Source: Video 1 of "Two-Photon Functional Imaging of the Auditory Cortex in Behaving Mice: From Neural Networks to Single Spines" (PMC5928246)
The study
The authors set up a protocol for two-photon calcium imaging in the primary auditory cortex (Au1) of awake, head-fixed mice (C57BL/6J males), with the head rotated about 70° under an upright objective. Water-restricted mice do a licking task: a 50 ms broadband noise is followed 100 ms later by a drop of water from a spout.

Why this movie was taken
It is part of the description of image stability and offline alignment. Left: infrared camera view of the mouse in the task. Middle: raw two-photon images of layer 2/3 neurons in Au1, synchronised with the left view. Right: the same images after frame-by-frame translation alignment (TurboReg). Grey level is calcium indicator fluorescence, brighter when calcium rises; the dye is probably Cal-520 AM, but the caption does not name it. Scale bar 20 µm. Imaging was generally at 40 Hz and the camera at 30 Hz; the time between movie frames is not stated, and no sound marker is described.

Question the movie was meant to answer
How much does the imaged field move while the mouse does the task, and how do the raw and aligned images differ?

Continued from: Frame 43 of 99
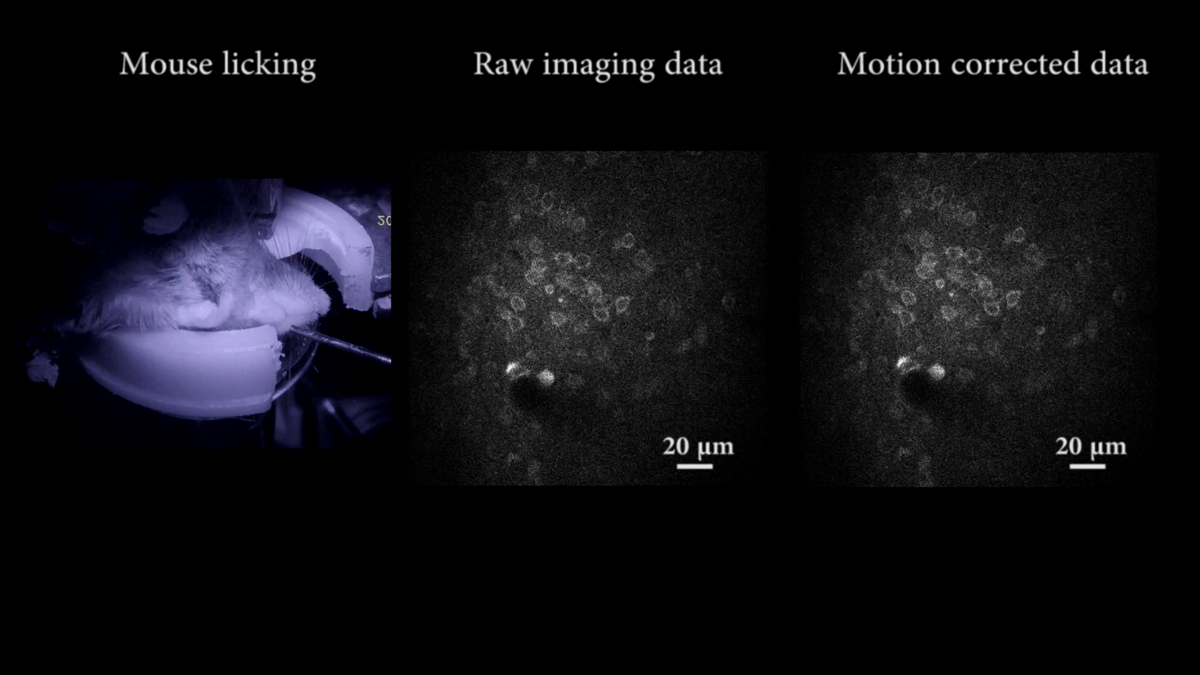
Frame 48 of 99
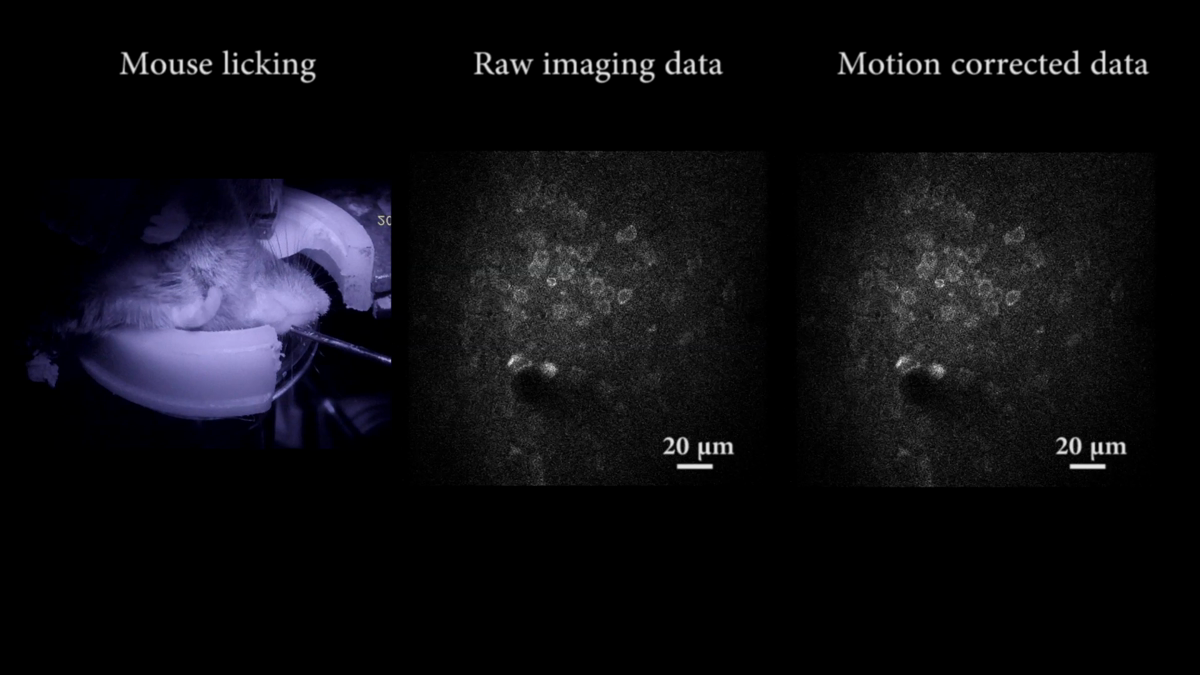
The cortex is recovering from its large sideways jump. In the raw field, the bright pair beside the dark gap and the soma at the far side of the cluster slide together by about 4-5 µm, mostly in the first three steps, then nearly stop close to the position they held before licking began. That decelerating return suggests brain tissue relaxing back once a push ends, though active muscle effort could also contribute.

Depth mostly follows the same course. The rings above the centre that were sharp during licking soften as the slide proceeds and the irregular soma broadens. Late in the interval the tissue makes one further excursion, losing those rings almost completely in one step and partly regaining them in the next, when sideways motion has almost stopped. So the two axes share a relaxation but are not locked together, and alignment leaves the depth part intact.

The edge cells that brightened during the lick bout fade close to their resting level without changing outline, completing a calcium transient rather than slipping out of focus.

No tongue protrusion is seen. The forelimb curls upward late, after the sideways motion has largely stopped, so that gesture did not start the recovery.

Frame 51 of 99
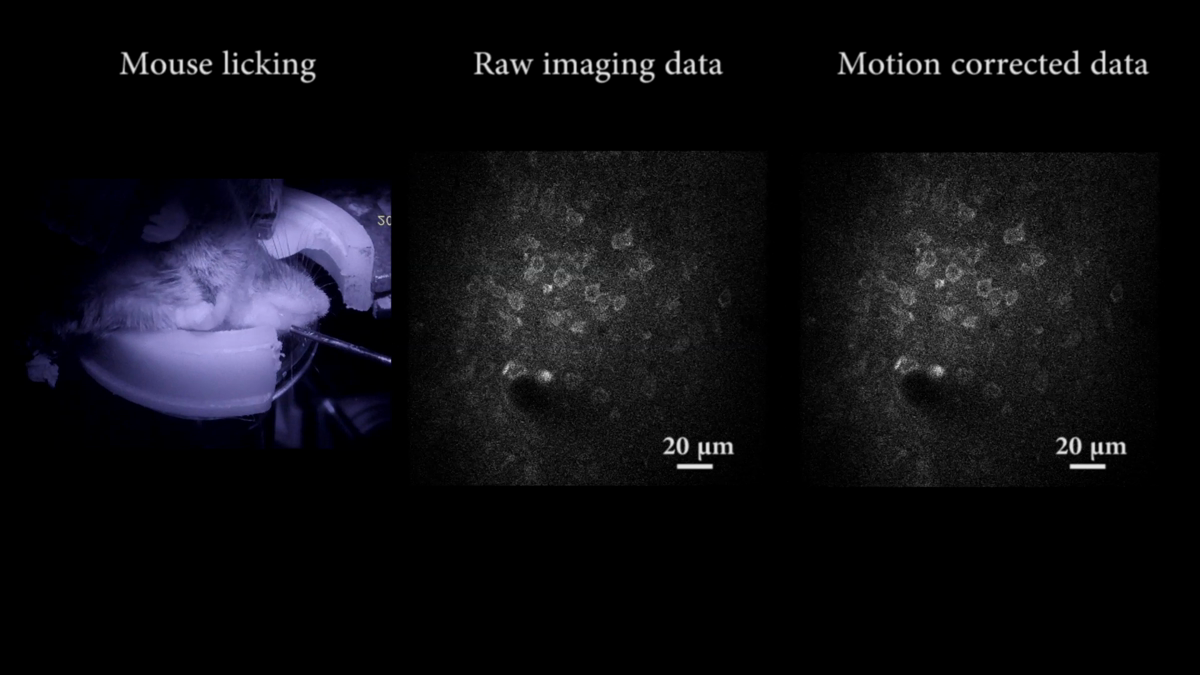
The cortex slips again after a brief hold, and this time the posture change comes first. The mouse keeps its forelimb curled through the first step, then lowers and folds it in the second as its cheek and chin change shape, with no clear tongue protrusion. The raw somata barely move sideways until the third step, when the bright pair beside the dark gap, the compact central soma and the irregular soma shift together by about 4-5 µm. Alignment nearly cancels this. Weight transferred from the forelimb could push the brain with a short delay, though this is a single example.

Depth changes little while the tissue holds still and shifts clearly only in the third step, together with the sideways slip. The irregular soma then broadens and shows a short process and its dim neighbour strengthens, the same kind of section seen just after the first lick. The two movements therefore probably share one push. The compact central soma ends looking brighter and more filled, but its ring is lost as its neighbours refocus, so calcium entry is not established.

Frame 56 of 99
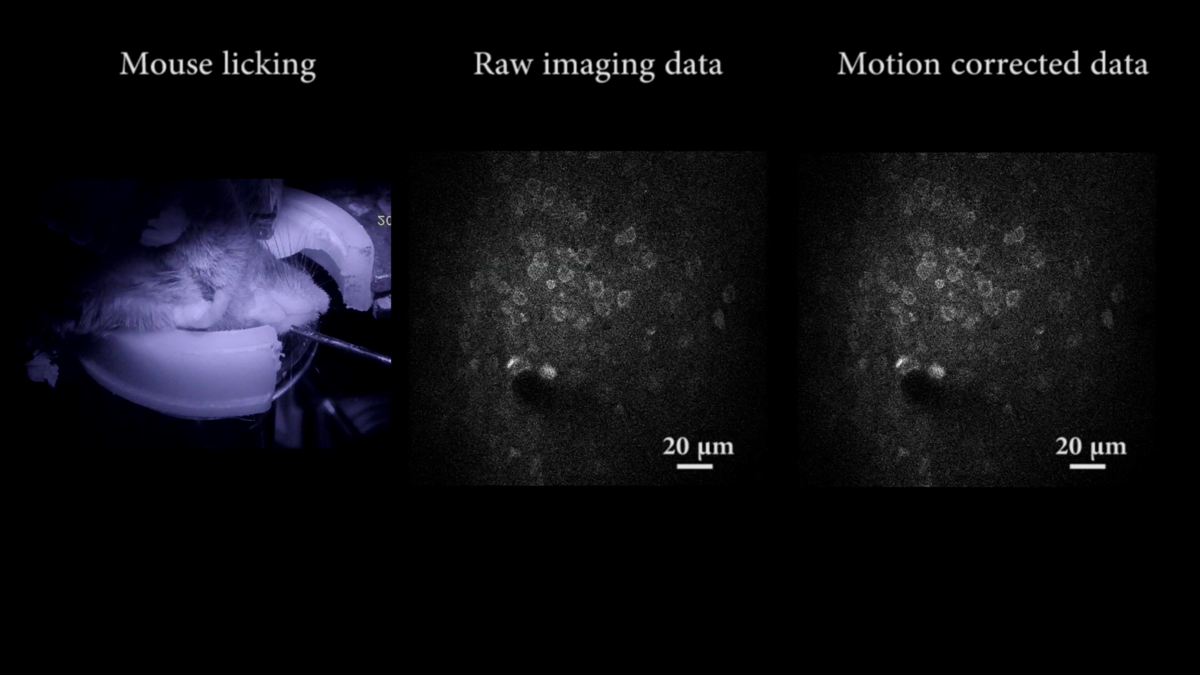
The cortex rebounds sideways by about 4 µm in the first step, undoing most of the last slip, then pauses, dips back about 4 µm and recovers most of that before nearly stopping. The bright pair by the dark gap, the compact central soma and the irregular soma travel together, and alignment removes most of the motion. The mouse keeps its forelimb folded, with no tongue protrusion, so licking or a large limb gesture is not needed for each swing. Elastic recoil of the brain, breathing or hidden bracing could drive it.

Depth follows the dip: the compact soma becomes a crisp round ring and rings above the centre sharpen, then soften again as the tissue returns.

The elongated cell at the field's edge, which brightened in the opening frames, fires again. It roughly doubles in brightness over two steps, peaks at the dip and is already fading by the end, while its outline stays fixed and the ring beside it changes little. Earlier frames with a similar section lacked this brightness, so it is probably a calcium transient rather than a cell brought into focus. It comes well after the marked noise and without licking, so it is most likely spontaneous or tied to an unseen movement.

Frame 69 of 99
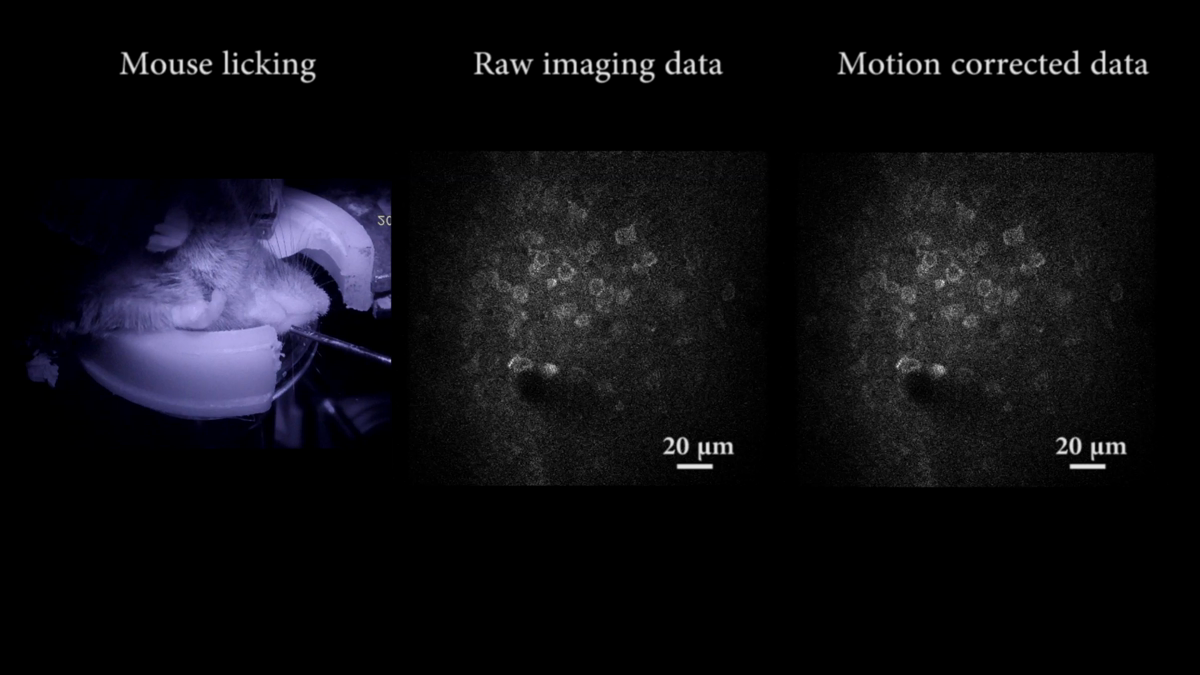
With the mouse quiet, its cortex comes almost to rest. The mouth stays closed by the spout and the forelimb stays folded apart from one brief lift late in the interval. The raw bright pair beside the dark gap drifts about 1.5 µm over the first few steps, then holds within about half a micrometre for most of the interval. Stillness of the visible body parts therefore steadies the tissue in the plane.

Depth settles too. The section drifts gradually over many steps as the rings above the centre soften, without a clear repeating rhythm; the flicker of the small central soma is within the image noise. Two departures stand out. One accompanies the forelimb lift, when the irregular soma broadens and then partly recovers, with almost no sideways shift. The other comes in the last step, when the irregular soma becomes an angular ring, its dim neighbour emerges, one of the bright pair opens into a ring and the gap turns oblique, as in earlier depth shifts. It has no visible cause yet; hidden bracing is possible.

The elongated edge cell fades smoothly toward its resting level over the first several steps. With outline and tissue steady, this is calcium being cleared after its transient, not a change of focus.

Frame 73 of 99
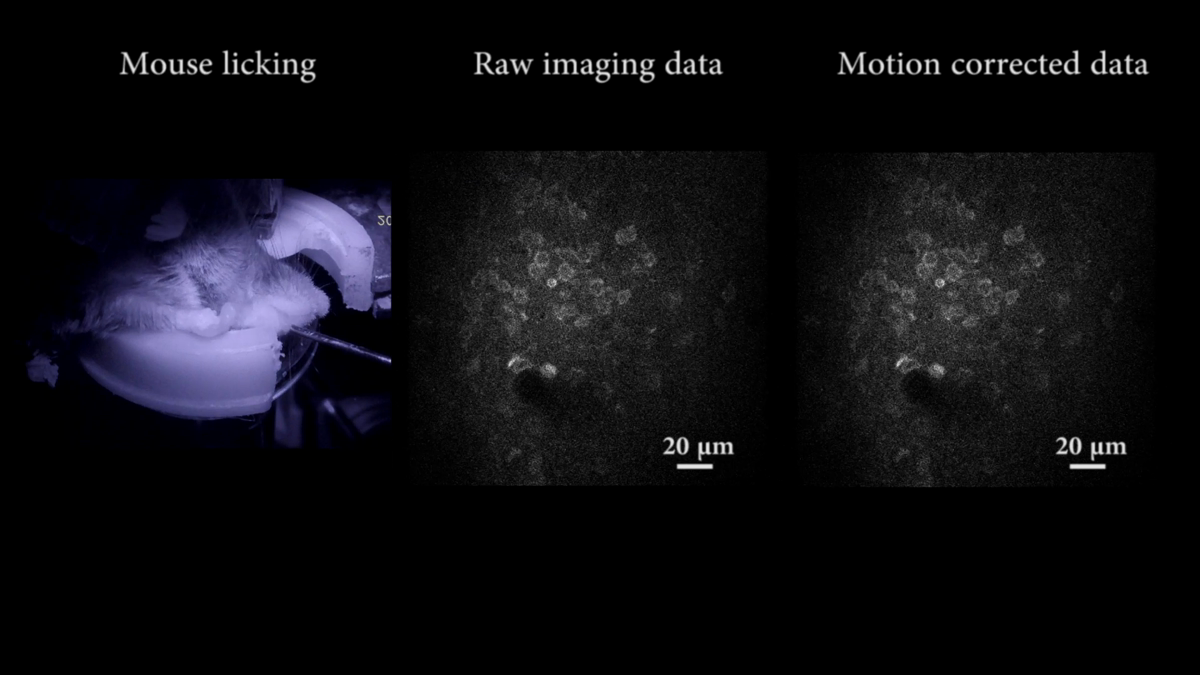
The mouse resumes licking after its quiet spell, and its cortex still hardly slides sideways. The jaw drops in the first step, closes in the second, then opens again with a pale protrusion, probably the tongue, at the spout before withdrawing in the last step. The forelimb moves forward and settles over the rim as licking starts. No speaker symbol appears, so these licks may be anticipatory or spontaneous. The raw bright pair beside the dark gap shifts about 2 µm with the first jaw opening and returns in the next step, but it does not move when the tongue itself comes out. A tongue stroke alone therefore need not push the brain; the effort of starting to lick, or the posture change with it, may matter more.

Depth still changes. The irregular soma remains a broad ring in the first step, then flattens by the last withdrawal as its dim neighbour fades, the compact central soma sharpens into a small bright ring and the open member of the pair closes up. The tissue has probably returned toward its earlier focal section. Because these cells are redrawn together, the compact soma's brightness is not evidence of a calcium response.

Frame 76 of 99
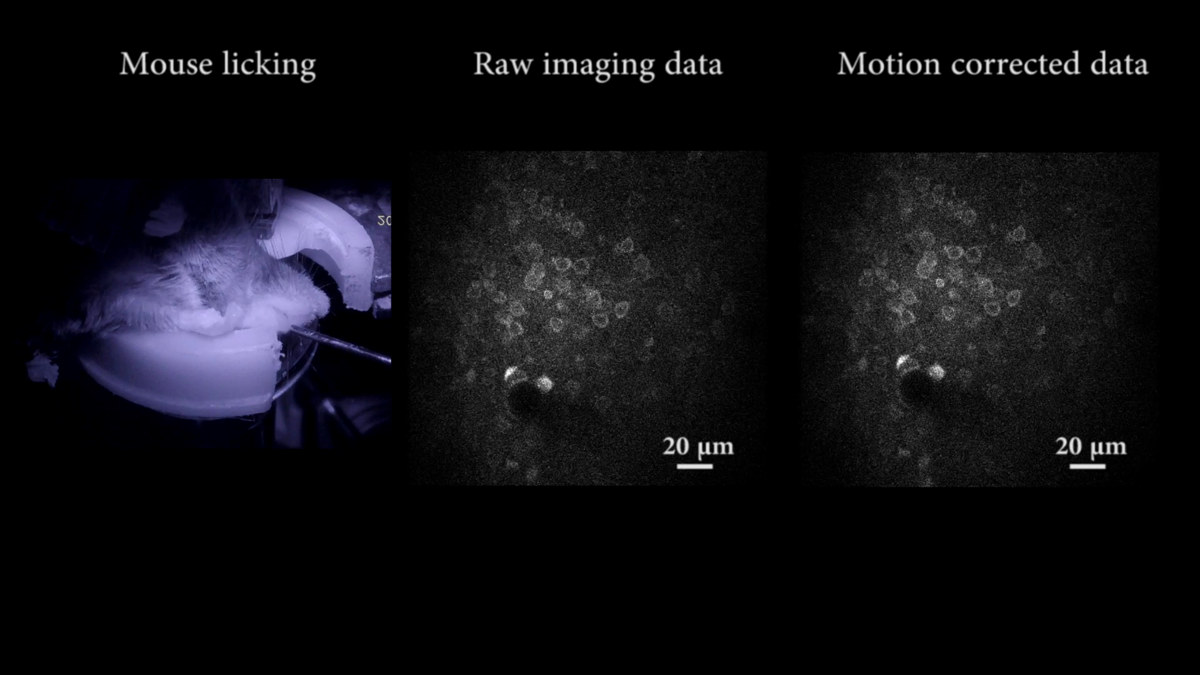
The mouse licks again, and the brain slides steadily sideways within the skull. A pale protrusion, probably the tongue, reaches the spout in the middle step and is withdrawn before and after it. In the raw field the bright pair beside the dark gap, the compact central soma and the irregular soma move together by about 3-4 µm in the first step and 3-4 µm more over the next two, all in one direction. That is most of a cell body, yet alignment holds them within about 1-2 µm. The slide starts just after the previous tongue stroke and continues whether the tongue is in or out, as it did early in the first lick bout. A sustained push from jaw, neck or bracing muscles during licking explains this better than separate jolts from each lick, but the muscles themselves are not seen. No speaker symbol appears.

The cortex shifts progressively in depth along with the slide. The irregular soma narrows to an angular ring, and at the cluster's far side and upper edge other cells sharpen into crisp rings while the dark gap rounds up, much as in the earlier bout. Because neurons dim and sharpen together as their outlines change, refocusing remains likelier than calcium. The edge cells that lit up in the first bout stay dark although the section is now much the same.

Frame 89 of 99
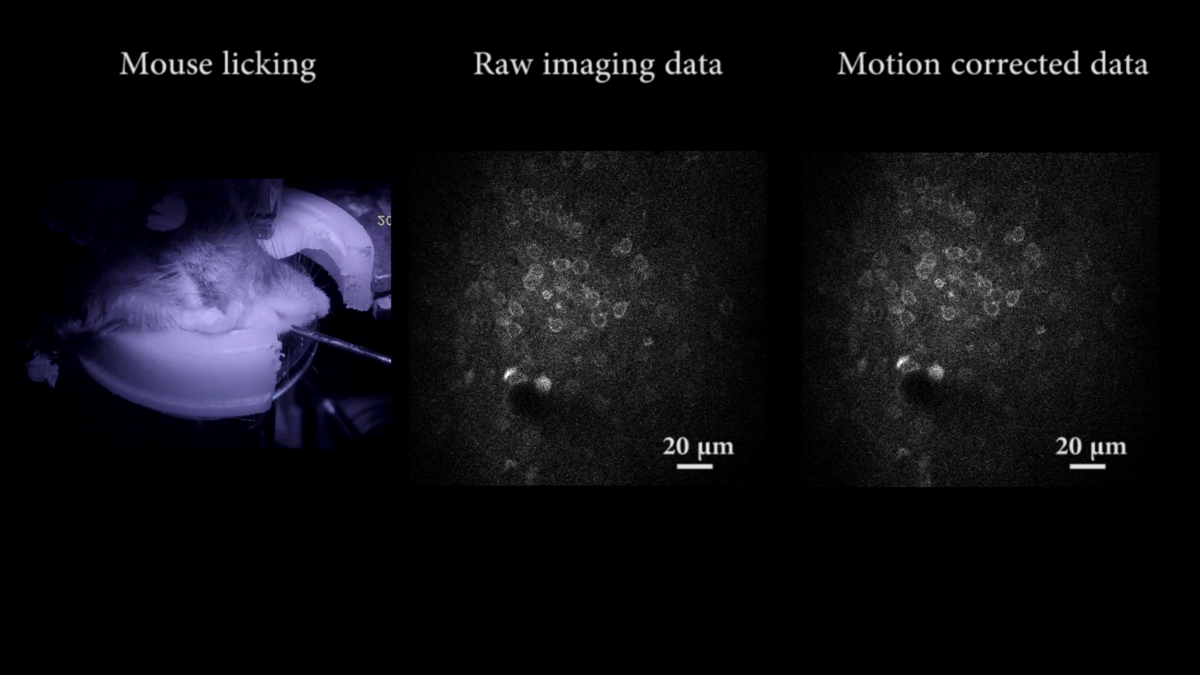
The mouse licks repeatedly through this interval, and its cortex stays displaced while it does. The tongue clearly reaches the spout four times, with a smaller protrusion later, separated by withdrawals of one or two steps. No speaker symbol appears, so this bout is not a response to a marked noise; the mouse may be collecting water, anticipating it or licking spontaneously.

The raw cells first travel about 3 µm farther in the direction of the last slide, hover there within about 2 µm for several steps, swing some 4-6 µm back during the later licks, and finally move out again by 3-4 µm. They end close to where the interval began, but well away from their position when the mouse was quiet; alignment removes almost all of this. The movement does not step in time with the tongue, so sustained bracing or jaw tension is a likelier push than each stroke.

The focal section is the one reached as the bout developed. The rings above the centre and the small ring at the cluster's base stay in view throughout, one of the bright pair varies between wedge and crescent, and the compact ring and the point below it come and go. These changes are shared among neighbours, which favours tissue movement over independent calcium transients. The formerly active edge cells remain dark.

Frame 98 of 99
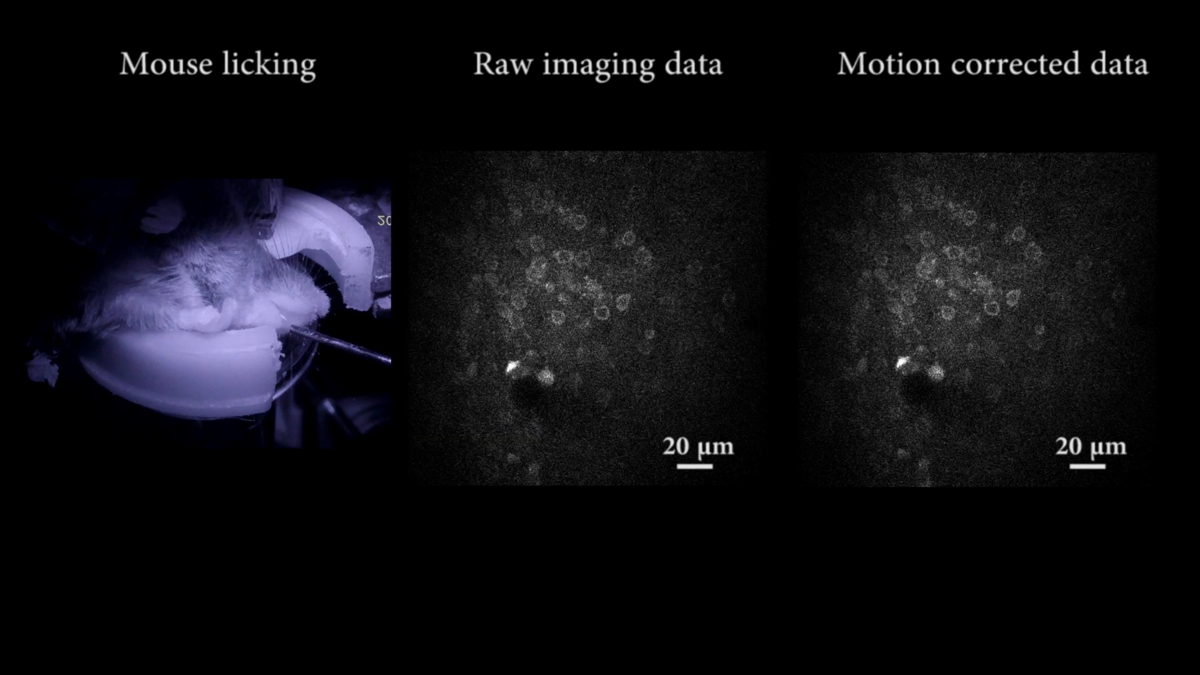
The mouse goes on licking, and its cortex swings sideways while settling at a new depth. The tongue reaches the spout clearly three times, early, soon after and midway, and is otherwise withdrawn; no speaker symbol appears. The raw field shows the bright pair beside the dark gap and the central rings moving together by about 2-3 µm, reversing by about 4-5 µm over the next steps, hovering, then swinging back about 6 µm as the tongue stays in. They end about 4-5 µm from the start, but alignment holds them within about 1 µm. Late relief of the push when licking pauses fits the relaxation seen after the first bout.

Depth does not follow this return. In the step with the second lick the compact central ring collapses to a dim point, one of the bright pair closes from a crescent into a compact wedge, and the irregular soma's dim neighbour sharpens into a ring. This section then largely persists to the end, even as the tissue slides most of the way back sideways; only the pair broadens slightly and the basal ring re-forms. So depth and sideways position usually change together but can separate, which suggests movement in depth plus slight tilt rather than calcium transients or an exact rhythmic repeat.

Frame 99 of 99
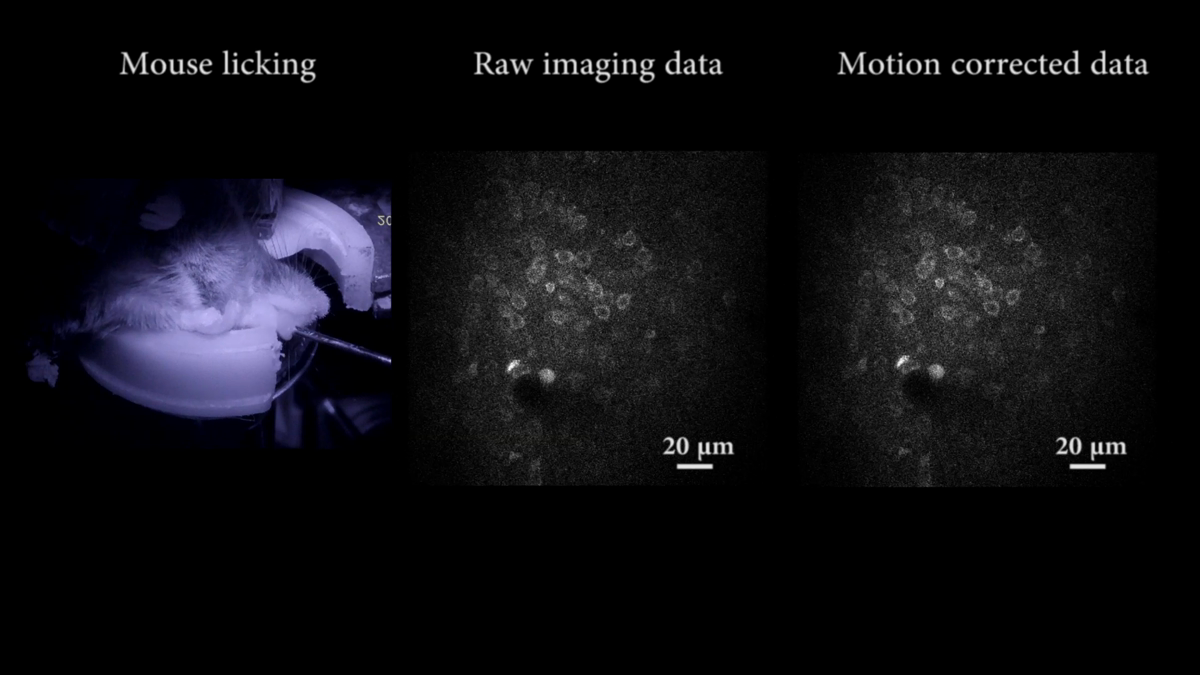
The mouse takes another lick in its continuing bout, and its cortex refocuses with almost no sideways movement. The jaw drops and a pale protrusion, probably the tongue, hangs at the spout tip while the forelimb stays folded. No speaker symbol appears, so the lick may be spontaneous or anticipatory. The raw bright pair beside the dark gap shifts by less than about 1 µm, again showing that a single mouth opening need not cause a sideways jump.

In depth, the compact central soma re-forms its bright ring, one of the pair reopens from a wedge into a crescent, the soma at the cluster's base blurs and the irregular soma's dim neighbour loses its ring. The central ring lost in the last interval was therefore only out of focus. Jaw effort could be moving the tissue, but one step cannot order the two events.

Across the movie, alignment corrects sideways swings of several micrometres but leaves this depth movement, which is the main confound when reading calcium here. Only a few cells brightened and decayed within fixed outlines, independently of the section in focus.

